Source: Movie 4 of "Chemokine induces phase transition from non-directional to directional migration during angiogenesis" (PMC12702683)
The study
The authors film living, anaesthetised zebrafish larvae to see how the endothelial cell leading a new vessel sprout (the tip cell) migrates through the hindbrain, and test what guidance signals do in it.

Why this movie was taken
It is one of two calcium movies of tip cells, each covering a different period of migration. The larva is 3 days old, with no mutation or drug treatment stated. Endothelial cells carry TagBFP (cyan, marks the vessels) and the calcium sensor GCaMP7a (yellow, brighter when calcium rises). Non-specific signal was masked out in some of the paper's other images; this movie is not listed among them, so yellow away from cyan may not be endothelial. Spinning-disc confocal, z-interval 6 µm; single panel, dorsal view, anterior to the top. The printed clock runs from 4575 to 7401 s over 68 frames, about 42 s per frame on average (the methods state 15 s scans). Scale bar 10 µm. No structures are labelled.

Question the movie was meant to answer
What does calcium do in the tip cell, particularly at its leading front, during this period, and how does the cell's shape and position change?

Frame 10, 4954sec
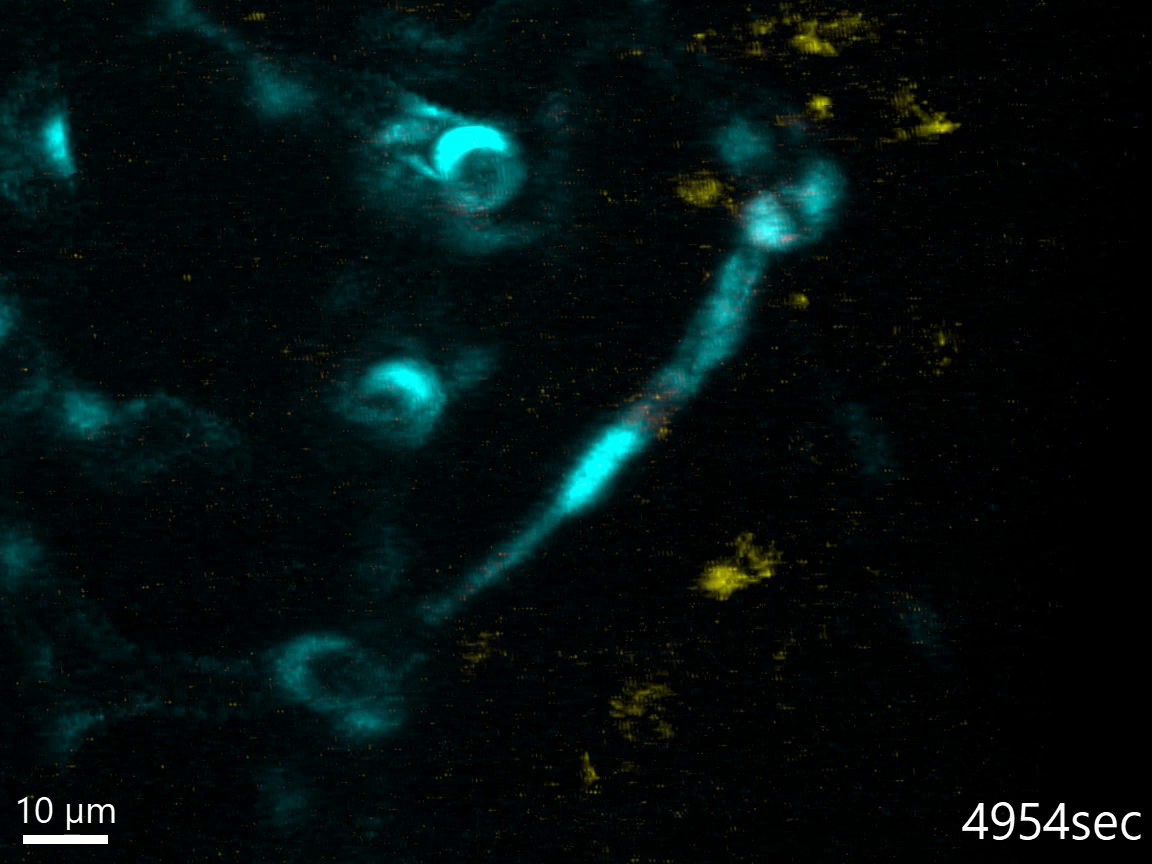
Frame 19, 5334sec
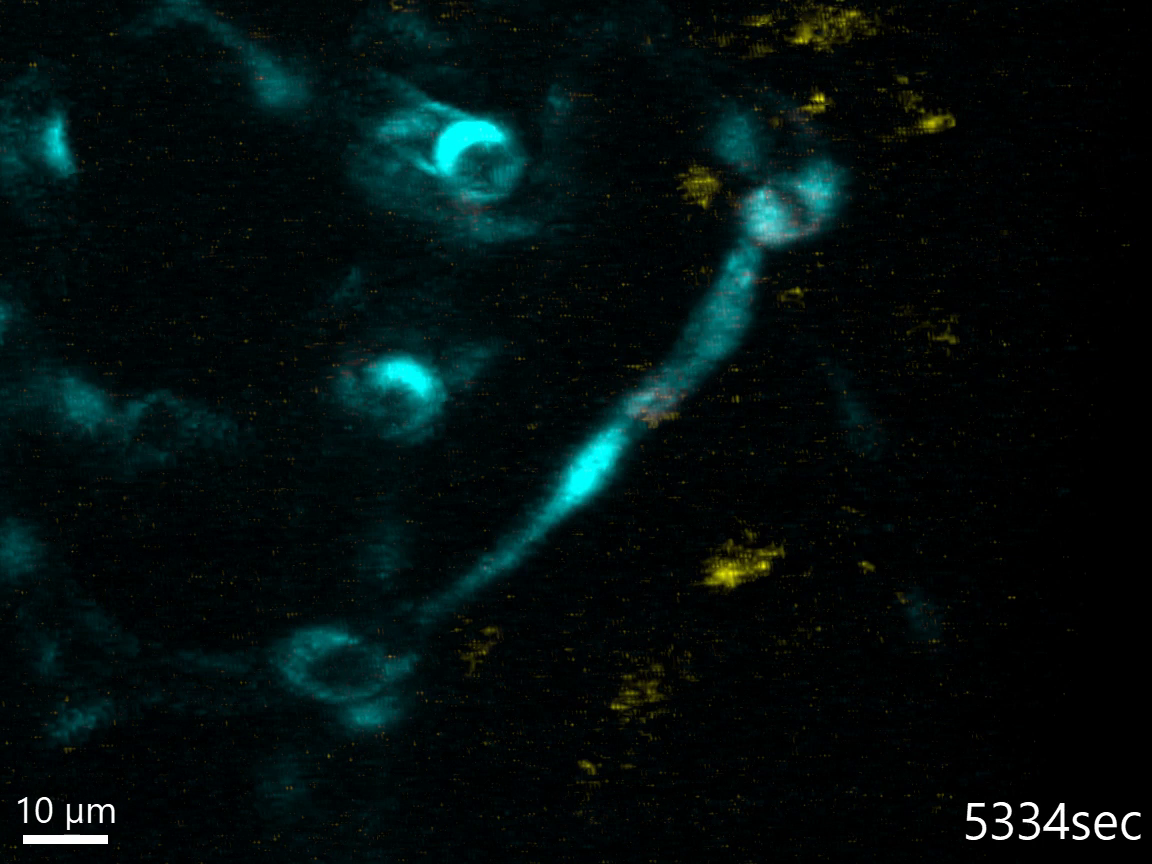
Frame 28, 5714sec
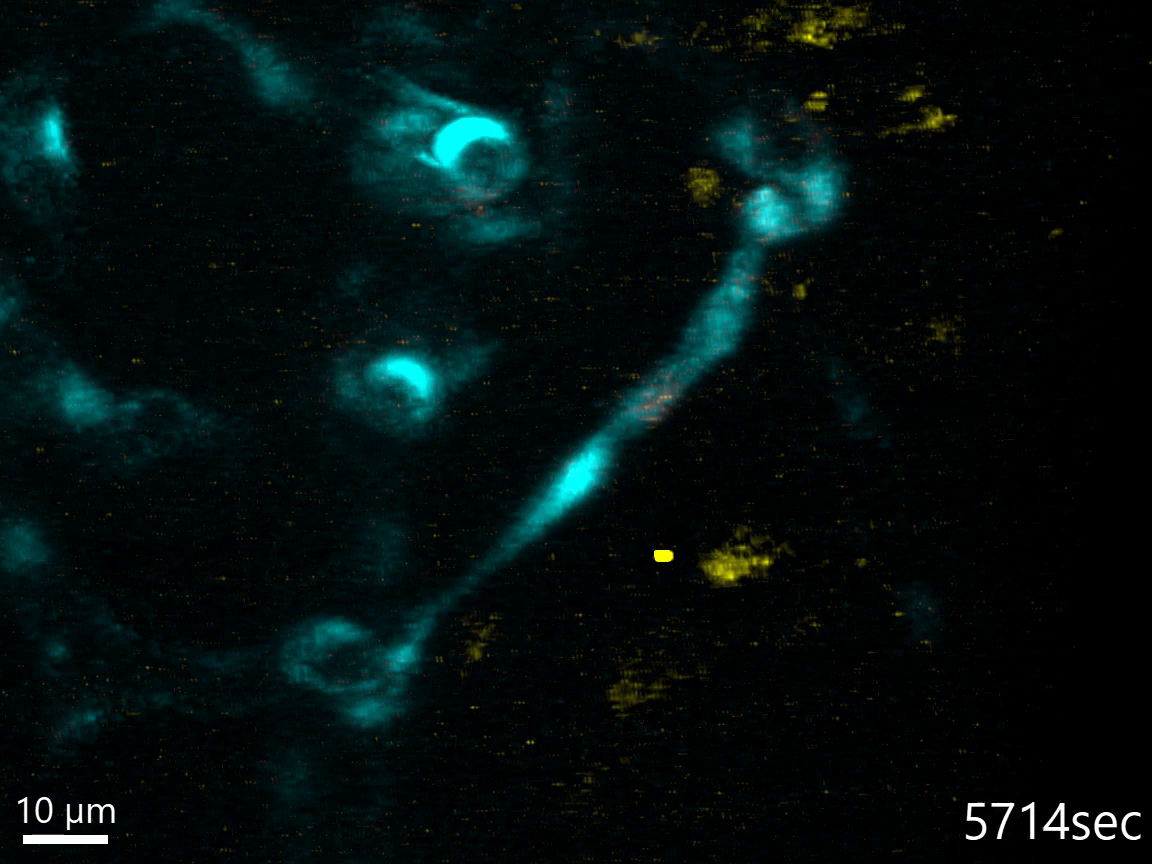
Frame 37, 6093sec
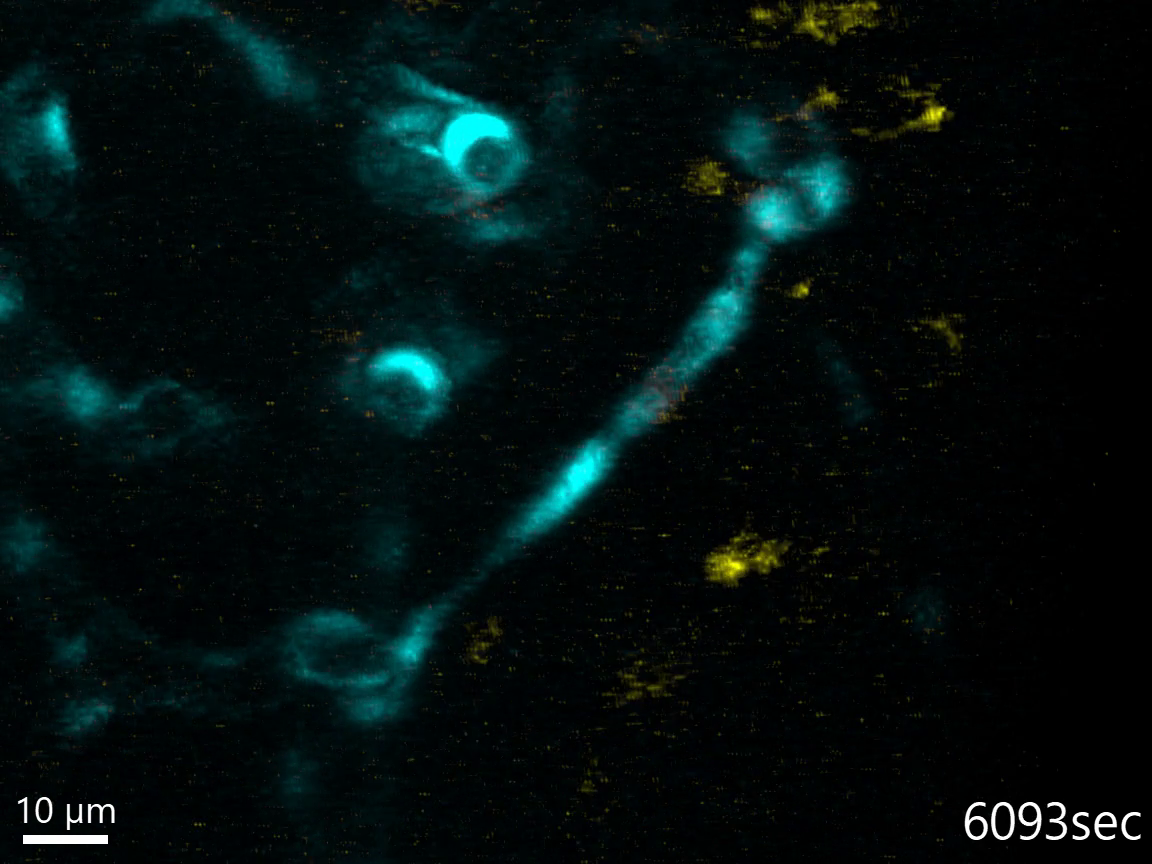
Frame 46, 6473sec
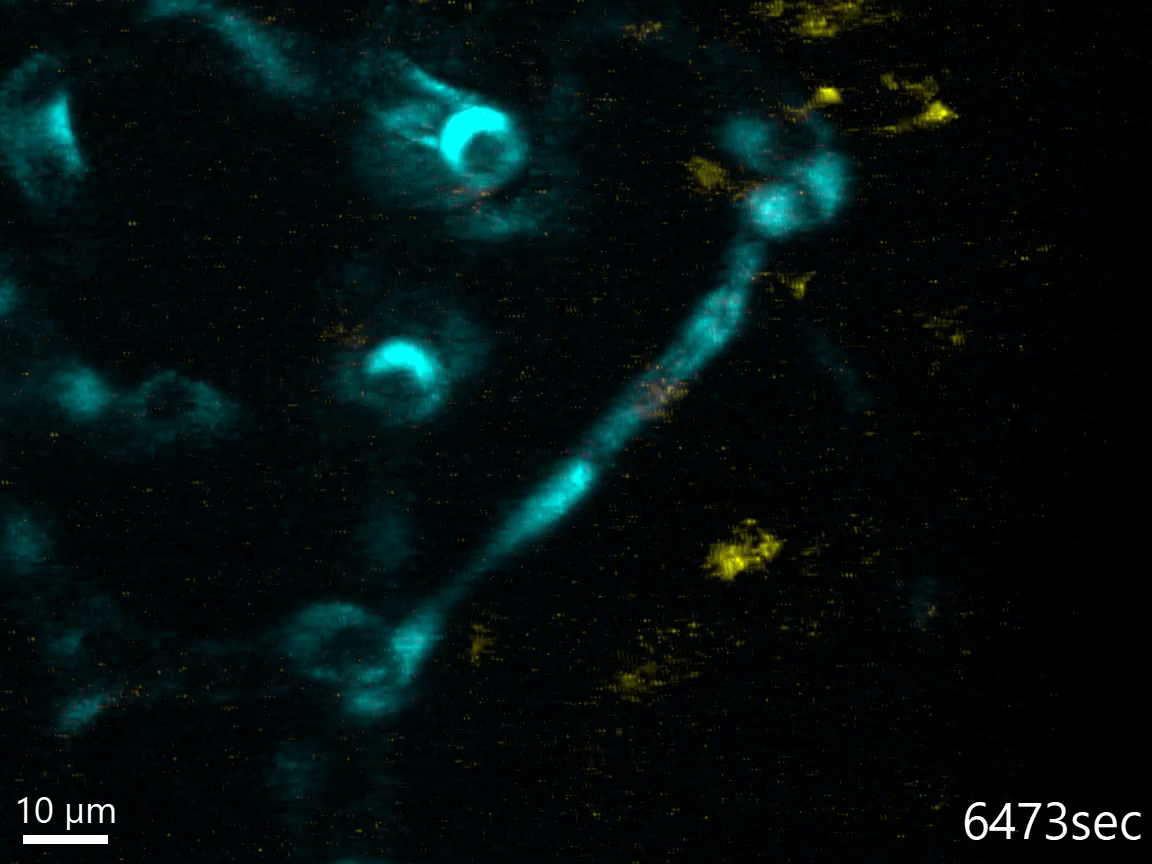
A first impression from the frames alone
Repeated calcium flares stop at the neck while the attached front is almost silent. Seen: GCaMP7a flares strongly in the lobed base (for example 4701, 6009 and 6895 s) but does not spread clearly into the shaft, dense body or front process, even when the whole lobe is filled at 6009 s. Established: in trunk sprouts a calcium spike fills its whole cell. Inference: the neck is probably a border between a following cell and the tip cell, so this period would show stalk or parent-vessel signalling, not tip-cell signalling. The alternative is one cell with strongly restricted calcium. This changes how the movie's calcium should be interpreted.

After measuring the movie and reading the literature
Vessel base flashes calcium separately from tip
In one growing brain vessel of a zebrafish larva, the base of the sprout flashed with calcium 20 times across two recordings and none of these flashes clearly passed its narrow neck, which suggests, without proving it, that base and tip are different cells.

Untested first: no junction, nuclear or dye-transfer data exist for this larva, so the cell border below is an inference, from one sprout.

What is seen: while this hindbrain sprout approaches and reaches its target vessel, nearly all its calcium activity is at its base. The cyan lobe flared strongly eight times in 47 minutes, most brightly at 6009 s, and in 7 of 10 flares measured the signal fell from half to a tenth within about 2 um near the neck. The upper shaft received on average 4% of the lobe's rise. The front is almost silent, with one faint event, and is attached only from about frame 19.

Movie 3 is the same sprout earlier: its final frame, 84 s after Movie 4, registers at 0.80 against 0.40 or less for mirrored controls. Taking both movies, 0 of 20 base flare onsets reached 5 noise units in shaft, body or front; 3 of 20 gave a weak rise above 3. In frame 60 of Movie 3 the reverse occurs: shaft, body and front all light while the base gives no clear flare. So the shaft has working sensor and that compartment can fill. The base is noisy, however, so a moderate base rise would be missed, and this is a single event. Movie 1, in another sprout, shows a second nuclear-channel object in the rounded base, and Fig. 4B shows a separate nucleus at the sprout base.

I infer a border between a following or parent-vessel cell and the tip cell, at about 75%. The main counter-evidence is that 4 of 5 tip-side events in Movie 3 are themselves local, so one cell with restricted calcium remains possible. Timing tests show neither coupling nor avoidance (p=0.42, p=0.28).

I also asked whether quieting is specific to the tip. It is not shown: base activity fell as well (18 of 69 to 8 of 68 frames), and the two falls do not differ (p=0.29).

The reader's conclusion that this changes how the movie should be read is too strong. The authors claim only that leading-front events disappear, and these pixels agree. The text read does not describe base flares; Fig. 4B shows unmarked green near the base in a mutant, and Fig. S4 was unavailable. Independent calcium in tip and following cells is known from trunk vessels: 78.9% and 91.6% of events occur alone. What is left is one example in a different vessel bed.

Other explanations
1. One cell with strongly restricted calcium, about 15 to 20%. For: 4 of 5 tip-side events in this sprout are themselves local, and 3 of 20 base flares have a weak rise beyond the neck. Against: the base, unlike the front, never joins a large event that fills the shaft (only one such event, frame 60), and the stop sits at one fixed narrow place.

2. Shaft lacks GCaMP. Excluded for Movie 3 by frame 60 (n=1 event). Unlikely in Movie 4, which still shows a faint shaft rise in frame 22 and a faint front rise in frame 10, though no strong tip-side event proves full sensitivity there.

3. Non-endothelial yellow cell over the base, about 5%. For: many off-vessel yellow patches surround the base in Movie 3. Against: flares fill the cyan lobe outline in Movie 4 while neighbouring patches stay steady.

4. Display clipping or sparse sampling hides spread. Contributes: a slow wave or dim rise can be missed. It does not explain the fall over a few um, because the same analysis finds shaft signal in Movie 3 frame 60.

5. Coupling between the two cells. 3 of 5 tip events followed a base flare within two frames, p=0.42: no evidence for it, but too few events to exclude it.

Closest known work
Nearest: PMC4720519 (Yokota et al. 2015, same group; opened). Stalk cells outside the aorta oscillate comparably to tip cells; 78.9% of stalk oscillations occur independently of tip cells and 91.6% of tip oscillations independently of stalk cells. Same: tip and following cell signal separately. Left as new: one example in a hindbrain sprout from the primordial hindbrain channel at 3 days, with an active base while the tip is nearly quiet.

PMC12702683 (source; opened): reports the quiet front; the text read does not describe base flares.

PMC6374405 (tmem33; passages opened): tip-cell oscillations and filopodia; the passages returned show no tip/stalk calcium border.

Liu et al. 2020, cited by the source for local calcium in retracting tip-cell protrusions: not found by search, not opened.

Six searches gave nothing closer.

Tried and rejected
Selective quieting of the tip: tested, not shown (p=0.29); base activity declined too. Lack of sensor in the shaft: rejected for Movie 3. Fading display within Movie 4 and duplicated frames: not seen. Coupling at a one to two frame lag: no evidence (p=0.42). Avoidance of coincidence: not significant (0 of 5, p=0.28). Frame 60 onset at 120 px, as stated in my first version: withdrawn; it exceeds 3 noise units only from 140 px. Movie 3 frame 70 is a spliced late frame, used only for identity and left out of the statistics. Mid-shaft yellow patch as a tip-cell signal: in Movie 4 it is steady and resembles off-vessel patches; in Movie 3 it rises with tip events because it overlaps the vessel.

